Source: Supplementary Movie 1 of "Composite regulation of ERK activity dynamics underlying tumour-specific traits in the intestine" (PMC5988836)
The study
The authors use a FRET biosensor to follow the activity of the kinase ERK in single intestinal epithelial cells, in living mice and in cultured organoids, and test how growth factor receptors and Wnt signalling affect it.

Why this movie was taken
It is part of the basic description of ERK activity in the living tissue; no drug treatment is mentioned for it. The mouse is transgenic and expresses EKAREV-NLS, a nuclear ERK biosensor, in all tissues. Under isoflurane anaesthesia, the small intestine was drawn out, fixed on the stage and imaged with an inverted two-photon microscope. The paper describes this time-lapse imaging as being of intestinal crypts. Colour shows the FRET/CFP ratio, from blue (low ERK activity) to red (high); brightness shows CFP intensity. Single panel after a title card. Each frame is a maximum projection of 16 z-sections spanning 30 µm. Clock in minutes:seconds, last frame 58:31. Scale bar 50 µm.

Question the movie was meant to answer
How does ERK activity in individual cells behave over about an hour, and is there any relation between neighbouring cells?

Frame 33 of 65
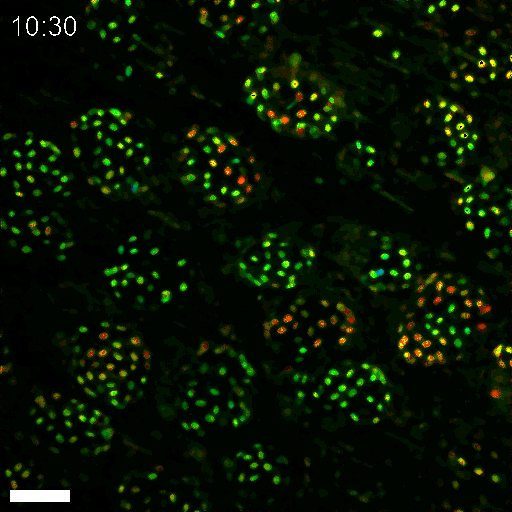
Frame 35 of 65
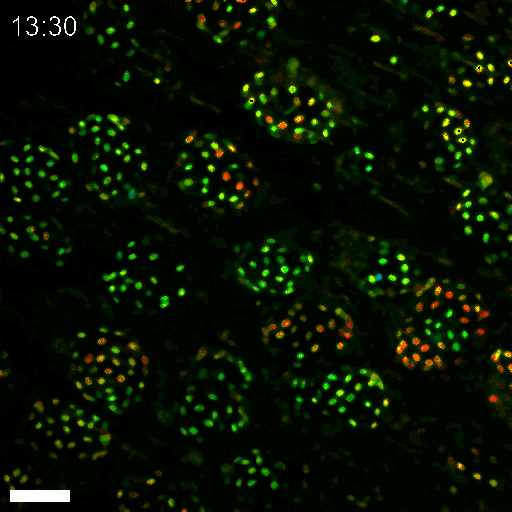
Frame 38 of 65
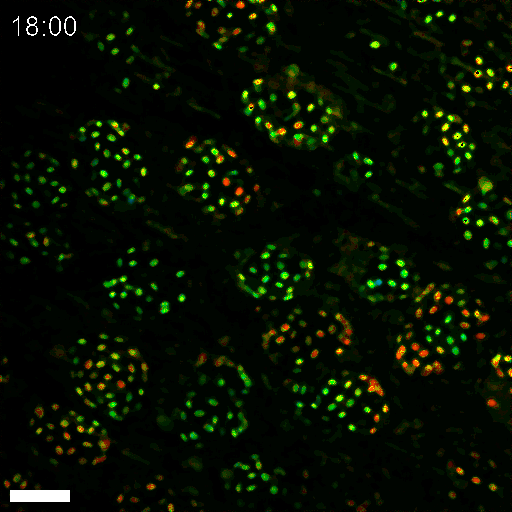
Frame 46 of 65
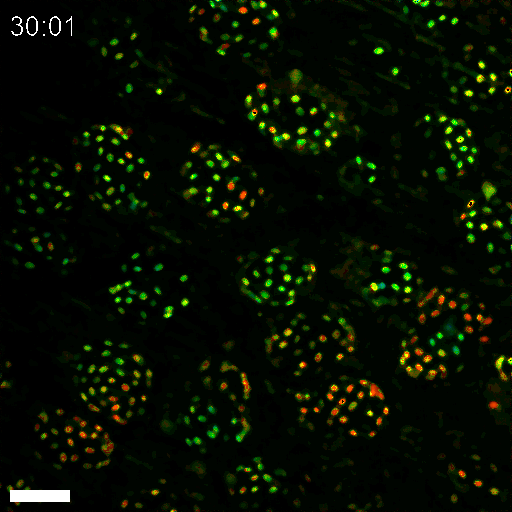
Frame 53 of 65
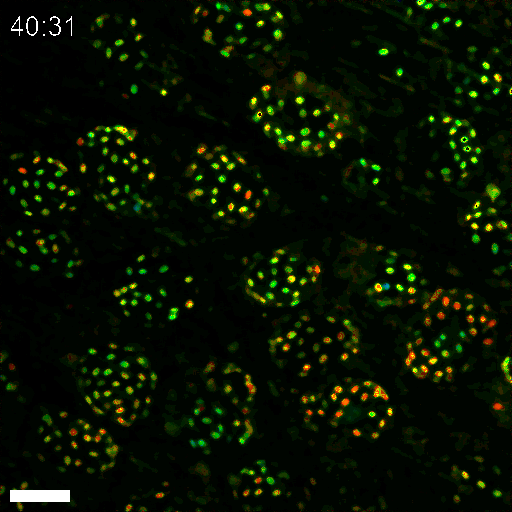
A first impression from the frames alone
ERK activation crosses almost a whole crypt, and decay starts at the side that fired first. Seen: one side of the rim becomes strongly active at about 13:30-16:30, central cells follow by about 22:30-25:30, and the far side by about 28:30. That is roughly 60 µm in 12 minutes. From about 40 minutes the first-lit side eases while later-lit cells are still high. Established: ErbB ligand shedding can relay ERK activation between epithelial cells, and feedback plus phosphatases end it. Inference: a relay with a timed shut-off in each cell would give both orders. The authors' label announces propagation, so the spread itself is expected. The ordered decay and the near-simultaneous firing of one whole side at the start are less expected.

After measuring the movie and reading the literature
ERK activation sweeps across one intestinal crypt
In one crypt of a living mouse gut, activity of the growth-signal kinase ERK starts along one wall, crosses the crypt at about 5 µm per minute and fades first at that wall, a sequence the source paper already plots for this same crypt.

The crypt is seen from below in a living mouse, its nuclei carrying an ERK sensor. It starts quiet. Following 18 usable nuclei after drift removal, all 18 switch on. Four on the right wall fire within about two minutes, at 12-14 minutes; central cells follow at 17-25 and the far side by about 27 minutes. Position predicts onset with rho -0.95, no shuffle in 5000 does as well, and the front moves at 4.9 µm/min. A different fit and a separate grouping with 20 onsets agree. The spread is real, in this one crypt.

The ordered decay is narrower than claimed. My first off-time measure was faulty for two cells that never became fully active, so I redid it. With valid cells only, the first wall falls below 0.60 at 37.5-40.5 minutes against 39-60 elsewhere (15 cells, p 0.012), and a lower level, 0.55, agrees (13 cells, p 0.010). At 0.50 there is no order, and 8 of 18 cells are still above it when the movie ends. Without the four wall cells there is no significant order at any level. One supportive index proved biased: a simulated shared clock gives most of its correlation. So: the first wall fades first; an off-wave through the other cells, and a fixed timer in each cell, are not shown.

Among nine other testable crypts in the same movie, three show an onset gradient and six do not; one survives correction, at 1.5 µm/min. Movie 3, an EGF-starved organoid, shows a moving patch; Movie 2, with EGF, shows scattered pulses by eye.

The source paper already has this. Fig. 1i-j is this crypt, three cells rising and then turning down in order, and Supplementary Fig. 1d is a kymograph across it. The paper attributes organoid propagation to shed EGFR ligands from inhibitor experiments; that is untested in this crypt. Similar waves are known in mouse skin at 1.5 µm/min and human colon monolayers at about 4.7 µm/min. A moving finite pulse should fade first roughly where it began, so the decay adds little.

What remains open is why one wall fires together. The crypt on that side was mostly active from the start (21 of 33 nuclei), but this is one untested case in a depth projection. An EGFR or sheddase inhibitor in vivo, with depth-resolved tracking of many crypts for longer than an hour, would settle it.

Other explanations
1. Outside cue (mesenchyme, active neighbouring crypt, stretch) switches on one wall at once. For: 4 of 4 rim cells on within 2 min, and the crypt on that side is mostly active from the start (21 of 33 nuclei). Against: the front then continues in order across the crypt. About 15% as whole explanation; about 30% as trigger only. One case, not tested.
2. One shared clock ends activity everywhere (anaesthesia, falling external ligand). For: no off-order beyond the rim; a simulated clock gives most of the retained-plateau correlation. Against: the rim's lead in fading (-0.099) exceeds the simulated clock (-0.037; 0 of 500), though that null is simple; field mean stays flat late. About 30% as contributor for non-rim cells.
3. Depth or projection: order runs wall to wall rather than rim to centre, but depth is not recoverable. About 5%.
4. Drift, bleaching, colour scale: same nuclei followed, CFP stable; colour quantisation makes the off-test threshold-dependent. About 3% for the spread, higher for the fine off-order.

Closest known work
PMC5988836 (source; passages, figures and supplements opened): same crypt, same spread, decline plotted for three cells; only the test of off-order is added here.
PMC4337632 (passages opened): mouse skin, spread from a few cells, 1.5 µm/min, pulse 47 ± 15 min, EGFR/ligand dependent, plus linear wound-edge waves. Same kind; differs in tissue and in speed (4.9 µm/min here).
PMC9499537 (passages opened): human colon monolayers, waves of about 4.7 µm/min from apoptotic cells, duration plotted against distance. Similar speed; differs in being in vitro with an apoptotic trigger (no trigger identified here).
PMC8548211 (abstract only): EGFR ligands act redundantly in ERK waves.
Left as new: nothing established; the synchronous firing of one wall is uncommented but is one case.

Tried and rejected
First off-time measure: rejected, it assigned times to two cells that never reached the threshold. Retained-plateau correlation as evidence: rejected, biased. A check on-off correlations in three other groups (rho 0.60-0.80): not used, since off is defined after on and grouping split crypts. Cell-by-cell off-wave beyond the rim: not supported. Bleaching, drift, frozen frames as cause of the spread: rejected. Passage between crypts: seen on the onset map only, not tested.

